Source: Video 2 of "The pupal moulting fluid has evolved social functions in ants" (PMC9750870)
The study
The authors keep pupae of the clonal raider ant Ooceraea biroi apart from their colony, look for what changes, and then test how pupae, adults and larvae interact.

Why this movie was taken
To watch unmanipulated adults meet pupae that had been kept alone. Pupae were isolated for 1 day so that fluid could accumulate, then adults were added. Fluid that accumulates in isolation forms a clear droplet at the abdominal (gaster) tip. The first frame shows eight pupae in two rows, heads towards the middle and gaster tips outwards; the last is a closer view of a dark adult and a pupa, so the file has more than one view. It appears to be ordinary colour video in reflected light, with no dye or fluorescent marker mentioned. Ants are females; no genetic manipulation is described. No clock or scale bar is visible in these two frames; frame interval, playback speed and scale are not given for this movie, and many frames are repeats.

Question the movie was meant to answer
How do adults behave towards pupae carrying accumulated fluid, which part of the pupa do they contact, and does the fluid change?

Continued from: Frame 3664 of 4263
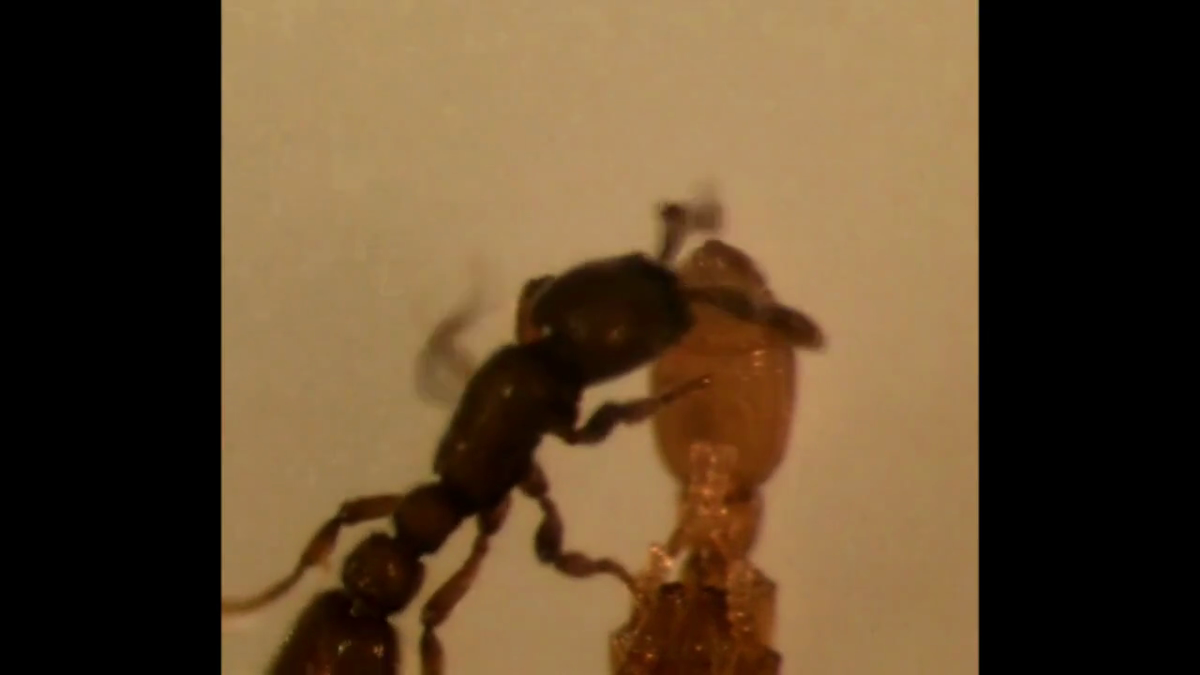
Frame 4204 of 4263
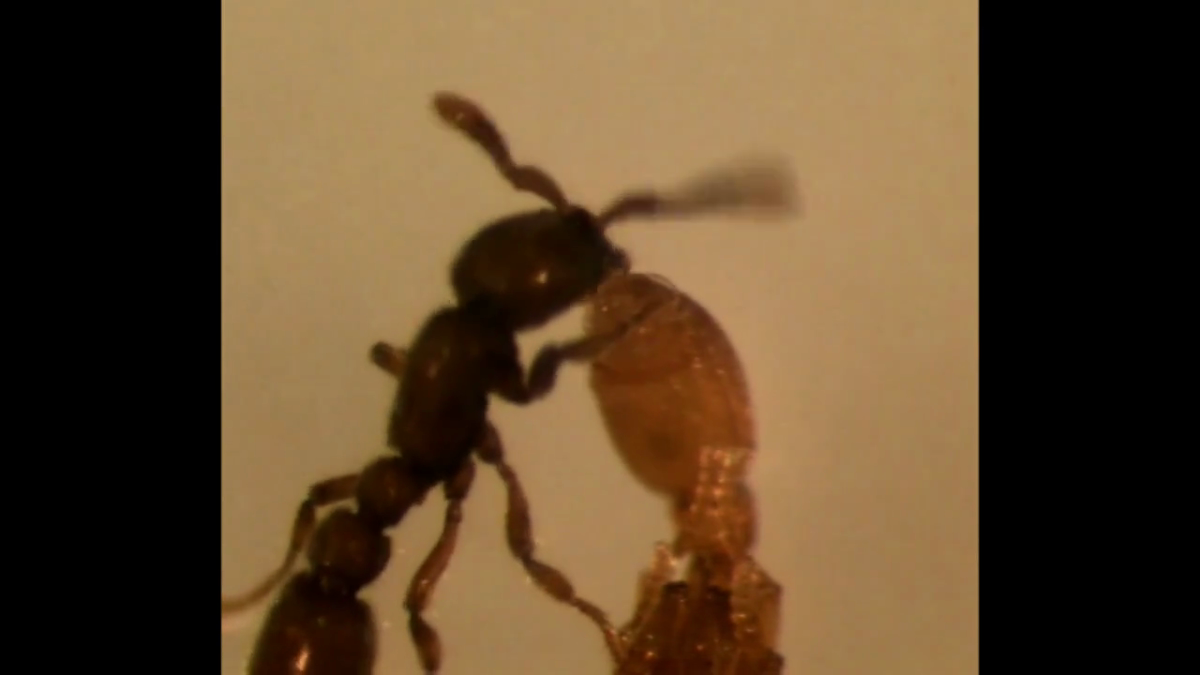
The adult has returned to the drained pupa for another long hold, this time pulling its gaster toward her. Early in the interval she moved her mouth end back to the tip, and the gaster bent over at the waist by roughly 40 degrees while the pupa's thorax stayed in place. With her foreleg hooked over the gaster, her grip explains this better than active bending by the pupa.

She then stayed nearly still, moving mainly her antennae, and no bead formed. She is probably licking residual film, or fluid still seeping out or trapped under loose pupal cuticle; a thin clear rim at the tip fits either a film or that cuticle. Prolonged grooming is also possible. As in the first close-up encounter, mouth contact outlasts the visible droplet.

Late in the interval she broke the hold: her head dropped onto the side of the gaster, antennae sweeping over it, her foreleg lost its hook and the gaster swung partly back. She then brought her head back to the tip and hooked it again. That the gaster rebounds when her grip slips supports pulling by the adult. Its outline remains full, with no visible wound.

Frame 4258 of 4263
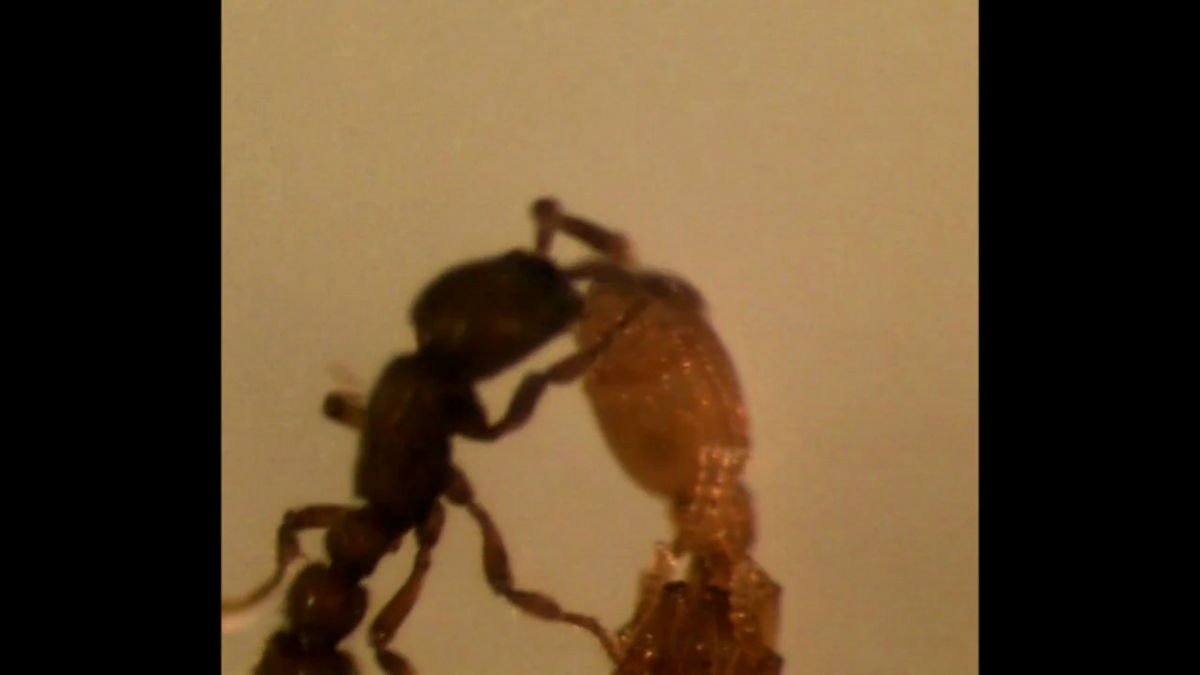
The adult breaks off her hold, lifts her mouth clear of the drained tip, then quickly returns to it, so she is still alternating licking or inspection with brief checks. While her head is raised, no bead stands on the tip and no drop hangs from her dark mandibles and the paler mouthparts beneath them, which again favours swallowing over carrying fluid away. The gaster stays bent toward her with only her forelegs on it, so the legs, not her mouth, are enough to hold it.

Her antennae sweep the air while her head is up, then fold down over the gaster as her mouth end settles beside the tip. That switch probably reflects renewed taste and touch of residual moisture or cuticle; grooming would look similar.

Across the movie, adults repeatedly settle at pupal gaster tips, and droplets disappear under that contact while an unvisited pupa keeps its bead. Drinking is the best explanation, although swallowing was never directly visible.

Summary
The pupae are immobile, late in development and unable to groom themselves. After a day alone, all eight in the opening view carry clear fluid at the gaster tip (frames 1–154), probably moulting fluid that has left the body. Adults explore by antennal contact, and the first contact visible is with a pupa's gaster and waist; she passes close to its droplet without stopping (frames 433–523).

In close-up, an adult approaches a fluid-capped pupa (frame 532) and settles her mouth end at the cap. The bulge shrinks and goes early in the hold (about frames 817–841, remnant gone by about 1041), yet she stays until about frame 1500. She then holds a second pupa's tip (frames 1954–2377), which is bare when exposed (from frame 2385) and rechecked several times, while an untouched neighbour keeps its bead. Spacing and marks identify these two as the third and end pupae of the lower row, both with beads in the opening view. In another view, an adult passes a dry tip, probes along the next pupa to its bead (frames 2881–2962), and the bead shrinks gradually and is gone by about frame 3449. She keeps returning to that tip, pulling the gaster toward her (frames 3655–4258). Drained tips do not visibly refill. Time is given in frames only, because real time and playback speed are unknown.

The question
Adults inspect pupae with their antennae, then settle with the mouth end at the gaster tip, where the fluid collects. The fluid does change: it disappears under prolonged contact in two pupae seen close up before and after (frames 532–1612 and 2944–3502). A third, the end pupa of the lower row, had a bead in the opening view and is bare after contact. The dry tip passed at frame 2881 probably also had one there, but its loss was not seen. The unvisited neighbour's persistent bead (frames 1954–2854) argues against evaporation or resorption.

The movie answers the contact site and the fluid loss clearly, but drinking only partly. Swallowing is hidden, and wiping or licking without ingestion is not fully excluded. It also cannot show what the fluid does for either partner.

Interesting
1. Mouth contact outlasts the visible fluid: an adult stays on the first tip after its bulge has gone (frames 841–1500), and another returns to a drained tip and bends its gaster by roughly 40 degrees (frames 3700–4258). They may be licking residue, grooming, or drawing out more fluid. I am confident of the long contact and the bending, but unsure of their purpose. Test: compare fluid output from gently bent and undisturbed isolated pupae, and adult visits to rinsed tips.

2. An adult bypasses a full bead nearby (frames 2494–2854), and a second rests her antennae over that pupa's head without going to its fluid, yet one probes steadily along a pupa to another bead (frames 2881–2962). The attractant may act only at close range or by contact. Confidence is moderate to low, as satiation could also explain the bypass. Test: offer fluid, water or blank droplets on dummies, with hungry and fed adults and antennae intact or removed.

3. One adult visits two pupae in series (frames 1072–2494), so fluid from several pupae could mix in one crop and perhaps pass to nestmates or larvae. The visits are well supported, but the mixing is a guess. Test: inject pupae with different dyes and image adult crops and larval guts.

